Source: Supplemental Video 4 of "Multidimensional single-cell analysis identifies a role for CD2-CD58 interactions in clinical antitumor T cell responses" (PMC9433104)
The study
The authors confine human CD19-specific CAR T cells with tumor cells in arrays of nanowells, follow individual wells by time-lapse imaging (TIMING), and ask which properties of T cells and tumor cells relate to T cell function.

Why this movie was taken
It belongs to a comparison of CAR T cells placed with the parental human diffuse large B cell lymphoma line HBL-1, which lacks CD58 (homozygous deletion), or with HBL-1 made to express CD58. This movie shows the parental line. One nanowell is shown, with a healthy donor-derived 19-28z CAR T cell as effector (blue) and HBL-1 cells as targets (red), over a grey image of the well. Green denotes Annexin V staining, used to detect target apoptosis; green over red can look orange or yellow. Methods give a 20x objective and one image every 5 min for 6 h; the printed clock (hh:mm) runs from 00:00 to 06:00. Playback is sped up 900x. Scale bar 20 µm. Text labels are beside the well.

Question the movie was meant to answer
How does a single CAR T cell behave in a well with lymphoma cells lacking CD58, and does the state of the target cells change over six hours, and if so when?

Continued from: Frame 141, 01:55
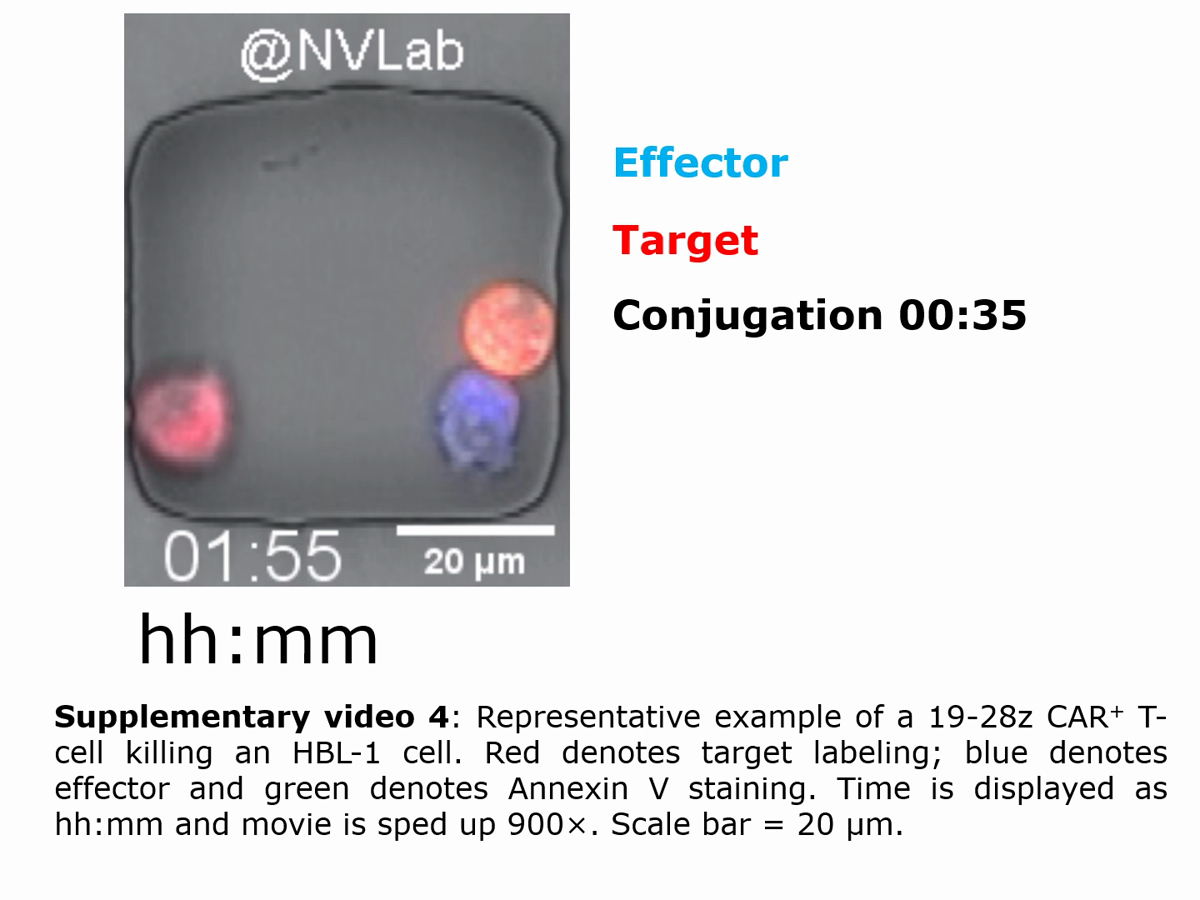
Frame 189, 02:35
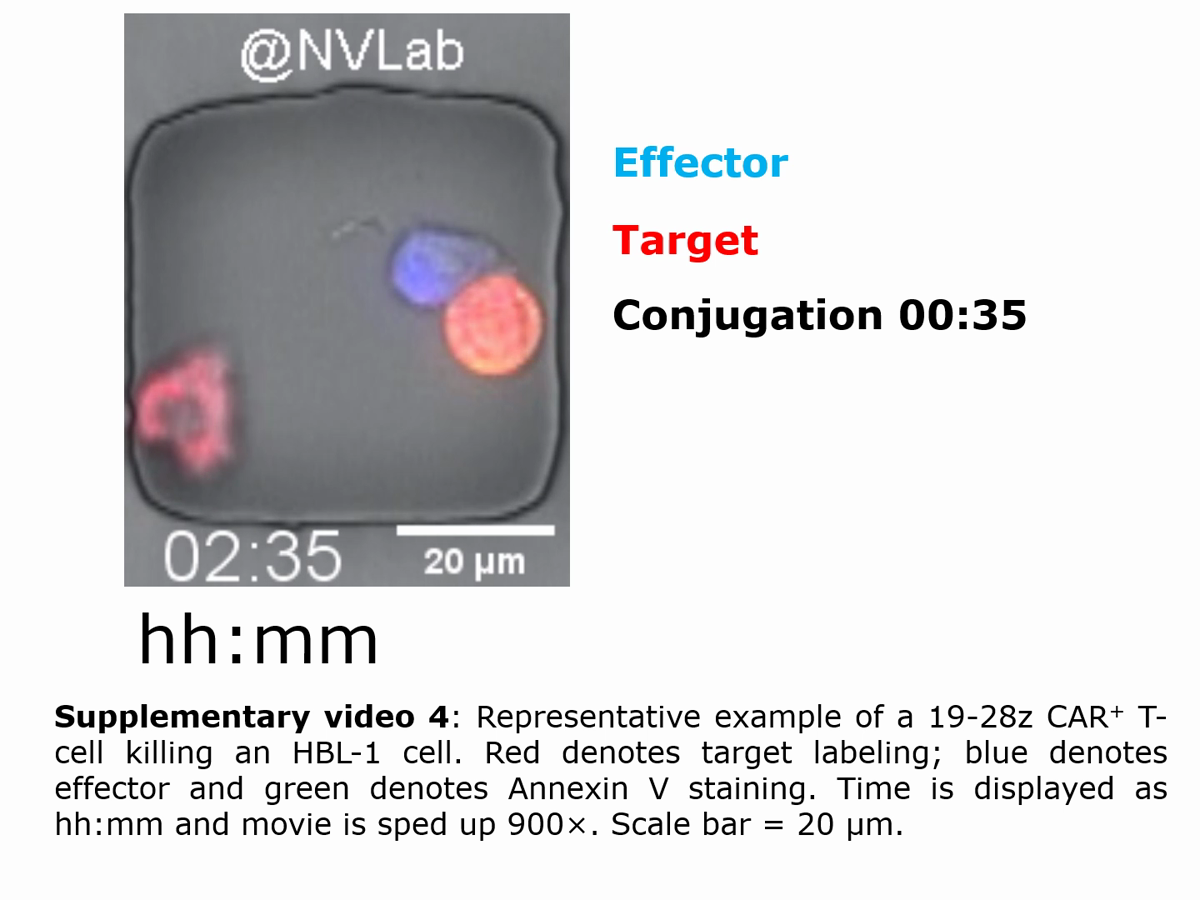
The CAR T cell is crawling around its target rather than letting go, two hours after conjugation and about 65 min after clear Annexin V staining. The ruffling I took as a possible prelude to release subsides by 02:00, when the T cell is compact again. At 02:20 a pale, ragged lobe forms on the side facing the target. By 02:30 this dye-poor lobe lies along the target's flank, and by 02:35 the dye-rich body has followed it, moving about 18 µm in 10 min and a little over a quarter-turn around the target. The tapered pale tip still points ahead along the target's surface. A pale leading end and a dye-rich rear also marked the cell during its search, so migratory polarity has probably returned. The target itself seems to be the surface it crawls on, with CAR-CD19 and integrin bonds probably giving grip.

The target stays Annexin V-positive, smooth and about 12 µm wide. It has stopped the shape changes it made before staining, suggesting lost cortical activity, but it has not visibly shrunk or fragmented. The untouched HBL-1 cell repeatedly extends lobes and rounds up, as at 02:05, without clear Annexin V signal, so its ragged outline at 02:35 is more likely motility than death.

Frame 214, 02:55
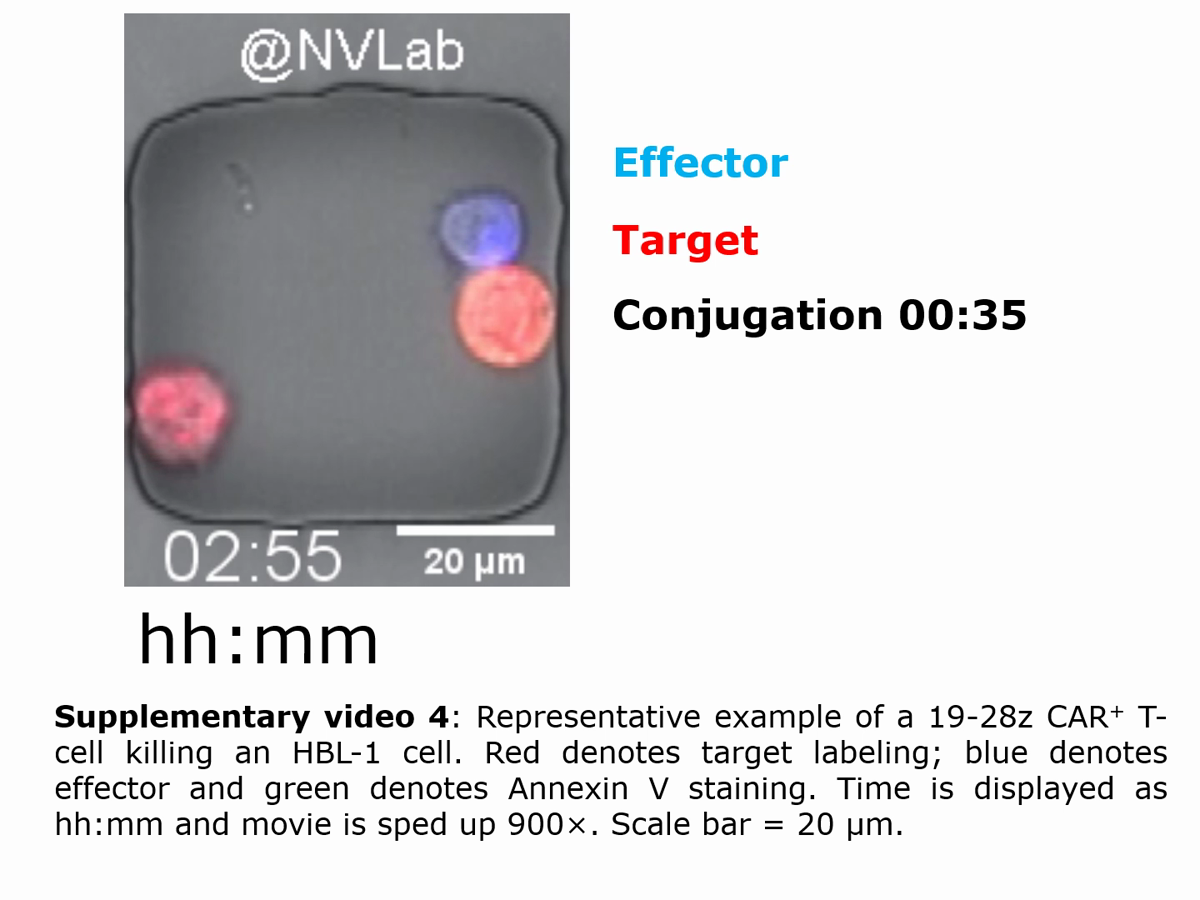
The CAR T cell alternates between crawling over its target and rounding up on it, and is still attached 140 min after conjugation and about 85 min after clear Annexin V staining. It continues further around by 02:40, when it is round on a narrow contact. At 02:50 a pale lobe stretches back along the target's flank, and by 02:55 the cell is compact again. It keeps pushing this lobe over the target rather than into the open well, so the target surface is probably still engaging its CAR and integrins.

The target remains Annexin V-positive, smooth and about 12 µm wide. In other work, cytotoxic T cells that fail to lyse their targets also detach late (PMC9299089), so a target that is marked but still intact may help explain this long hold; that link is a guess here. The T cell's dye gathers at the contact at 02:45 and 02:55 but not at 02:50, so it gives no evidence of a stable synapse.

The untouched HBL-1 cell pulls in its lobes and rounds up without clear Annexin V signal, confirming that its ragged outline was reversible.

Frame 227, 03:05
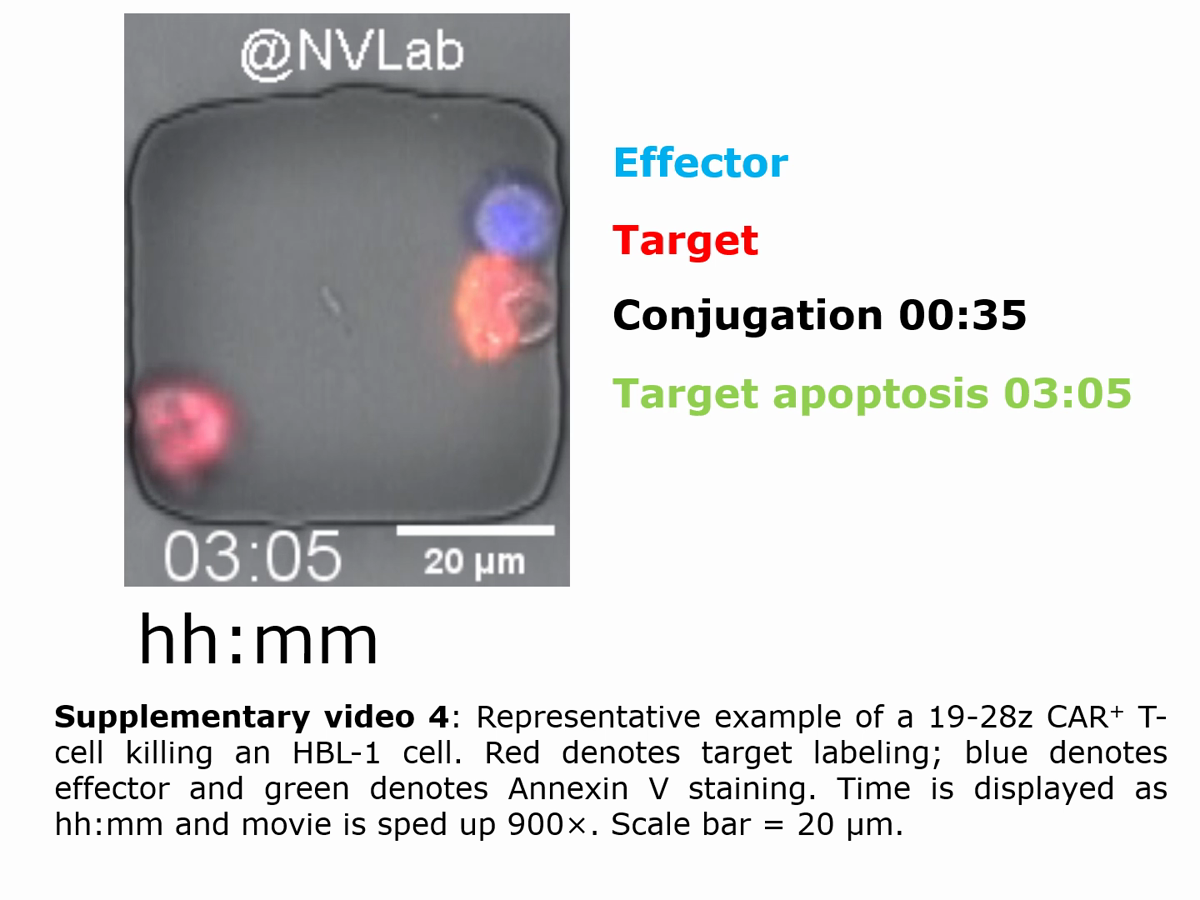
The contacted HBL-1 cell collapses abruptly between 03:00 and 03:05, 150 min after conjugation, and the authors date apoptosis to this frame. It is still smooth and round at 03:00, and over the past hour its outline has widened by about 6%, so it swelled or flattened slightly rather than shrinking. Five minutes later its labelled body has narrowed to about 8 µm, with an irregular edge and a nearly dye-free bubble bulging toward the well wall. Slow swelling followed by ballooning fits membrane damage and water entry, while caspase-driven contraction forcing membrane off a weakened cortex could look the same. Annexin V is no brighter than at 03:00, so the cell's shape has failed without a new rise in phosphatidylserine exposure; the earlier dim rim may have reported perforin damage before the cell was committed to die.

The CAR T cell still touches its victim through the collapse, on a narrow contact, and is round at 03:05. If the collapse helps trigger release, detachment could follow. The untouched HBL-1 cell stretches to about 16 µm and rounds up again, without clear Annexin V signal, so death remains confined to the contacted cell.

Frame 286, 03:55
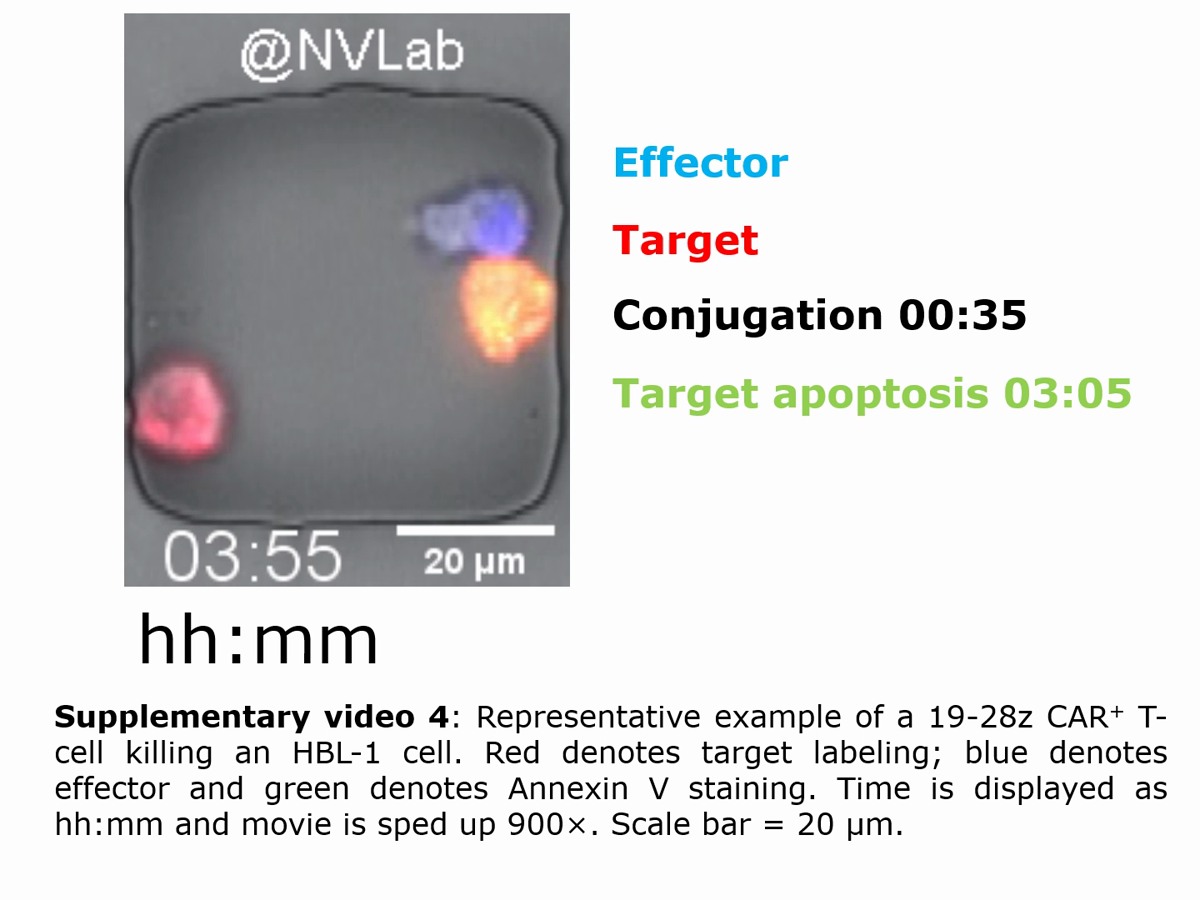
The contacted HBL-1 cell moves from collapse to an inert corpse. Annexin V begins to brighten by 03:10, spreads across the whole cell body and climbs for about 30 min to roughly two to three times its earlier level, then stays high through 03:55; the bubble persists to 03:15 but is gone by 03:20. Further phosphatidylserine scrambling may explain this, but a ruptured membrane would also admit Annexin V to the inner leaflet, so secondary necrosis is possible. In other cells, purified perforin gives dimmer Annexin V staining than necrosis does (PMC3171411), which would fit a dim rim followed by a bright corpse, but without a viability dye the two cannot be separated. The body stays angular, granular and almost motionless, and spans about 12 µm again, so the narrowing at 03:05 was not lasting shrinkage.

The CAR T cell is still attached, 200 min after conjugation and 50 min after collapse, so collapse alone has not triggered release. It extends a pale lobe from 03:10 to 03:25, rounds up by 03:30, then by 03:55 stretches to about 15 µm. Each time its dye-rich body shifts only a micrometre or two, so actin is pushing out a front without carrying the cell off.

The untouched HBL-1 cell spreads at 03:30 and rounds up again, still without clear Annexin V signal.

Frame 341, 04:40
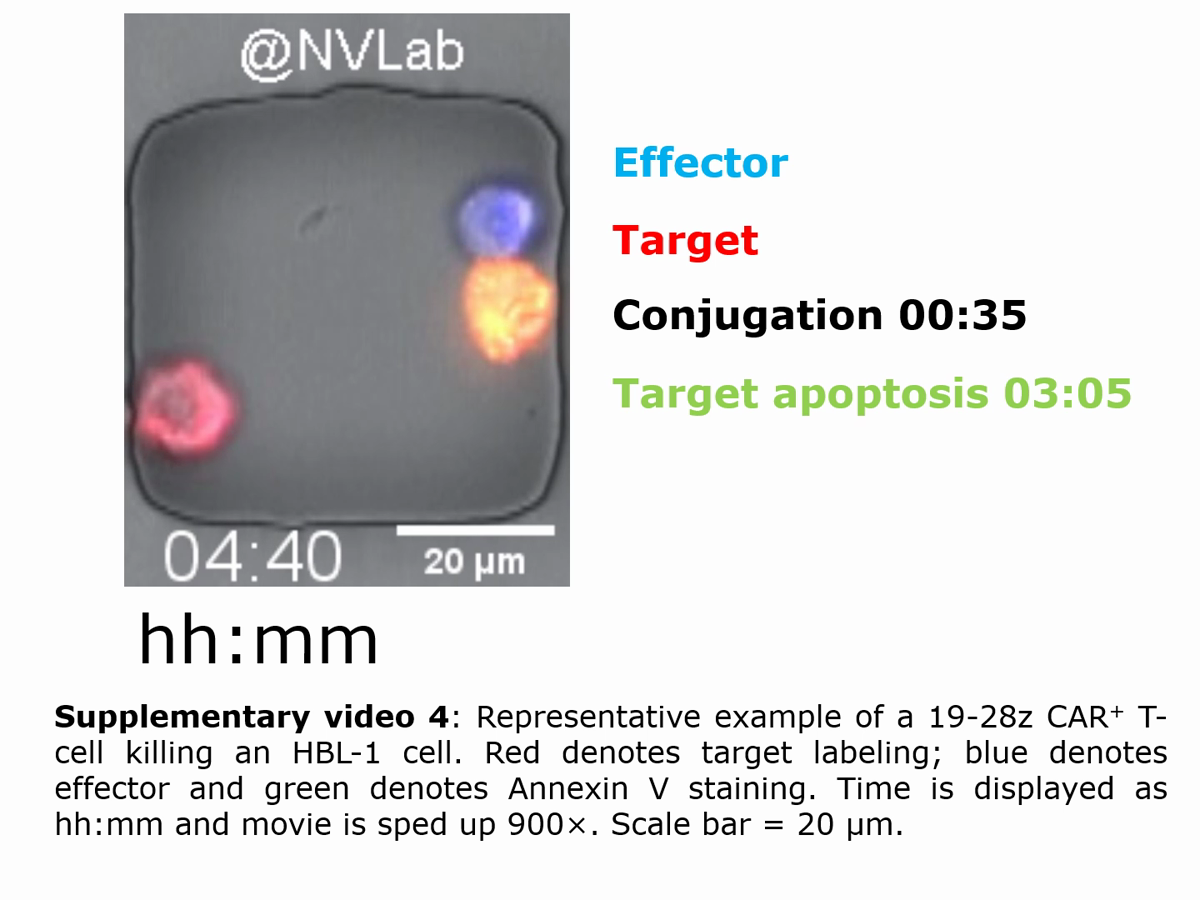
The CAR T cell is still bound to the corpse, 245 min after conjugation and 95 min after collapse, and seems to be tethered rather than immobile. It withdraws its pale lobe by 04:00, puts out a short point at 04:05, rounds up, extends a larger lobe at 04:25 and is compact again by 04:30. Each protrusion points into the open well, yet the cell body stays put. At 04:15 the T cell shifts about 2 µm away and the corpse follows by just over 1 µm, then both return by 04:20 while the well walls stay still. The two are therefore mechanically joined. Actin can evidently still push out a front, but residual CAR-CD19 or integrin bonds, or passive stickiness of the dead surface, probably hold the body back.

The corpse keeps its angular shape and strong Annexin V signal, with no visible fragmentation. The untouched HBL-1 cell spreads and grows lobes from 04:00 to 04:30, then rounds up, without clear Annexin V signal. This living target remains out of reach, so prolonged attachment may be costing the T cell a chance at a second kill.

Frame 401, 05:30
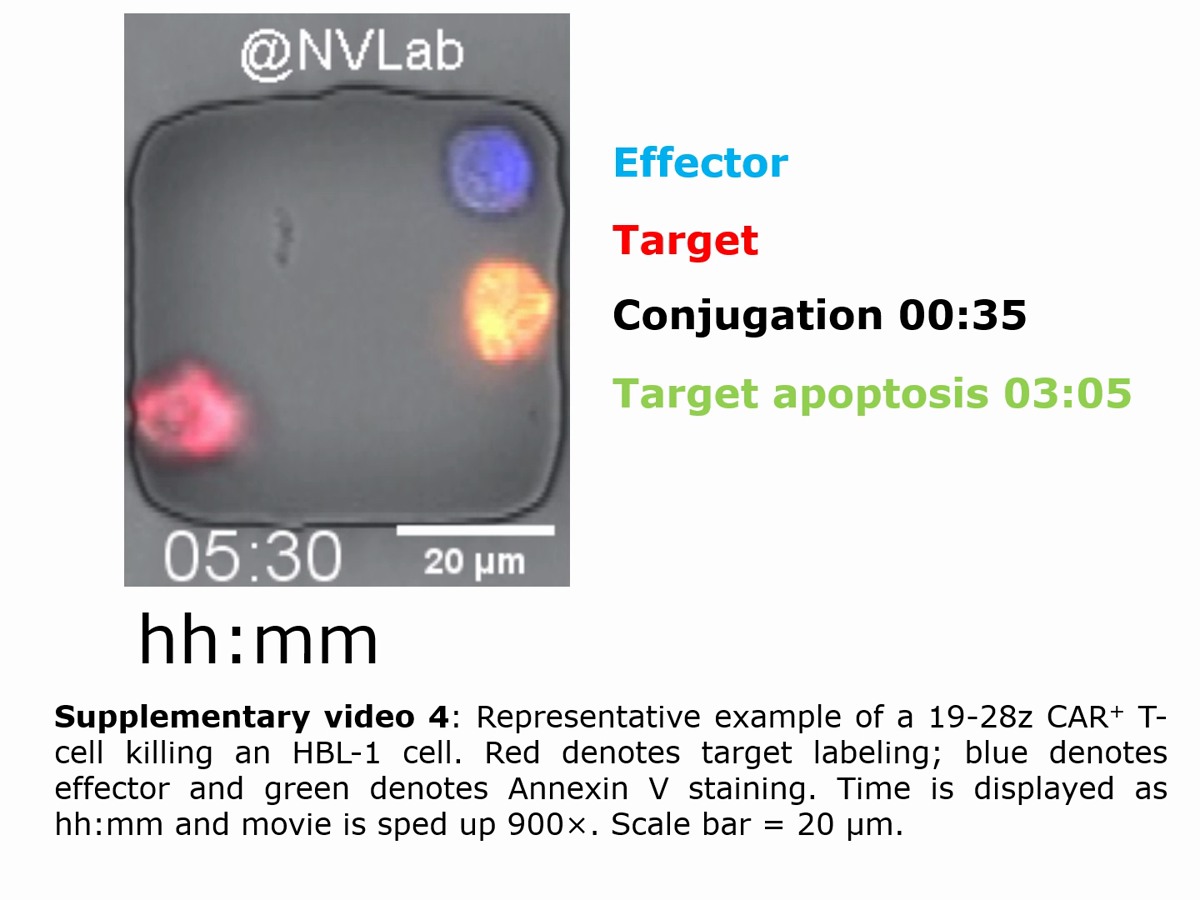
The CAR T cell finally releases the corpse between 05:10 and 05:20, about 275-285 min after conjugation and more than two hours after collapse. Release is abrupt: the cell stays round and attached through 05:10, then at 05:15 is stretched to about 15 µm, its pale, dye-poor front reaching along the well wall and its dye-rich rear already about 2 µm off the corpse. In that frame the corpse has moved about 1.3 µm after the T cell, and by 05:20 it has sprung back while the T cell lies about 10 µm clear. A last adhesive strand, too thin to see clearly, was probably pulling on it, which supports my view that the T cell was tethered rather than unable to move.

The corpse keeps its strong Annexin V signal across the release, so the final trigger was probably fading CAR signalling and integrin adhesion, together with the T cell's own pull, not a new change in the target. Slow decay of antigen contact could explain the delay, but this movie cannot show it.

By 05:30 the T cell is round again, about 6 µm from the corpse, viable-looking but not yet heading for the second target. That HBL-1 cell keeps forming points and lobes without clear Annexin V signal.

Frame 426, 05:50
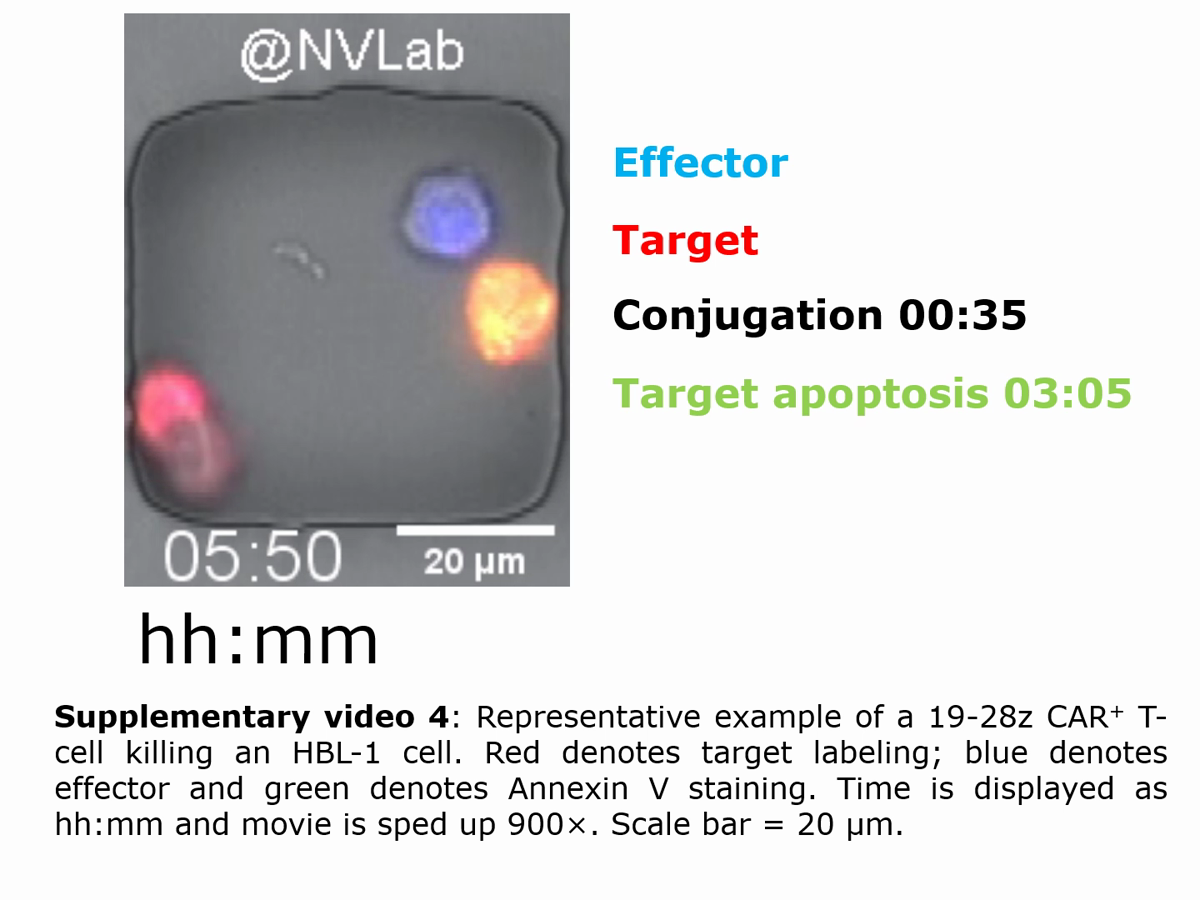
The CAR T cell remains free but has drifted back toward its dead target instead of heading for the living one. It moves about 8 µm net in 20 min, slower than its search before conjugation. A small dye-poor knob appears at 05:40, faces roughly rearward by 05:45 and is gone by 05:50, when the cell is round and within a micrometre or two of the corpse. The knob could be a rebuilt uropod or a brief protrusion, so migratory polarity is at best partly restored; prolonged CAR signalling may have left motility subdued. Renewed binding to the corpse is not established.

The corpse keeps its shape and strong Annexin V signal. The untouched HBL-1 cell points, compacts, then by 05:50 stretches to about 18 µm as a dye-rich body with a large dye-poor lobe. This is probably motility, with its labelled contents displaced to one end, but the lobe resembles the bubble at 03:05. Without Annexin V signal or T cell contact, death is less likely; withdrawal of the lobe would support motility.

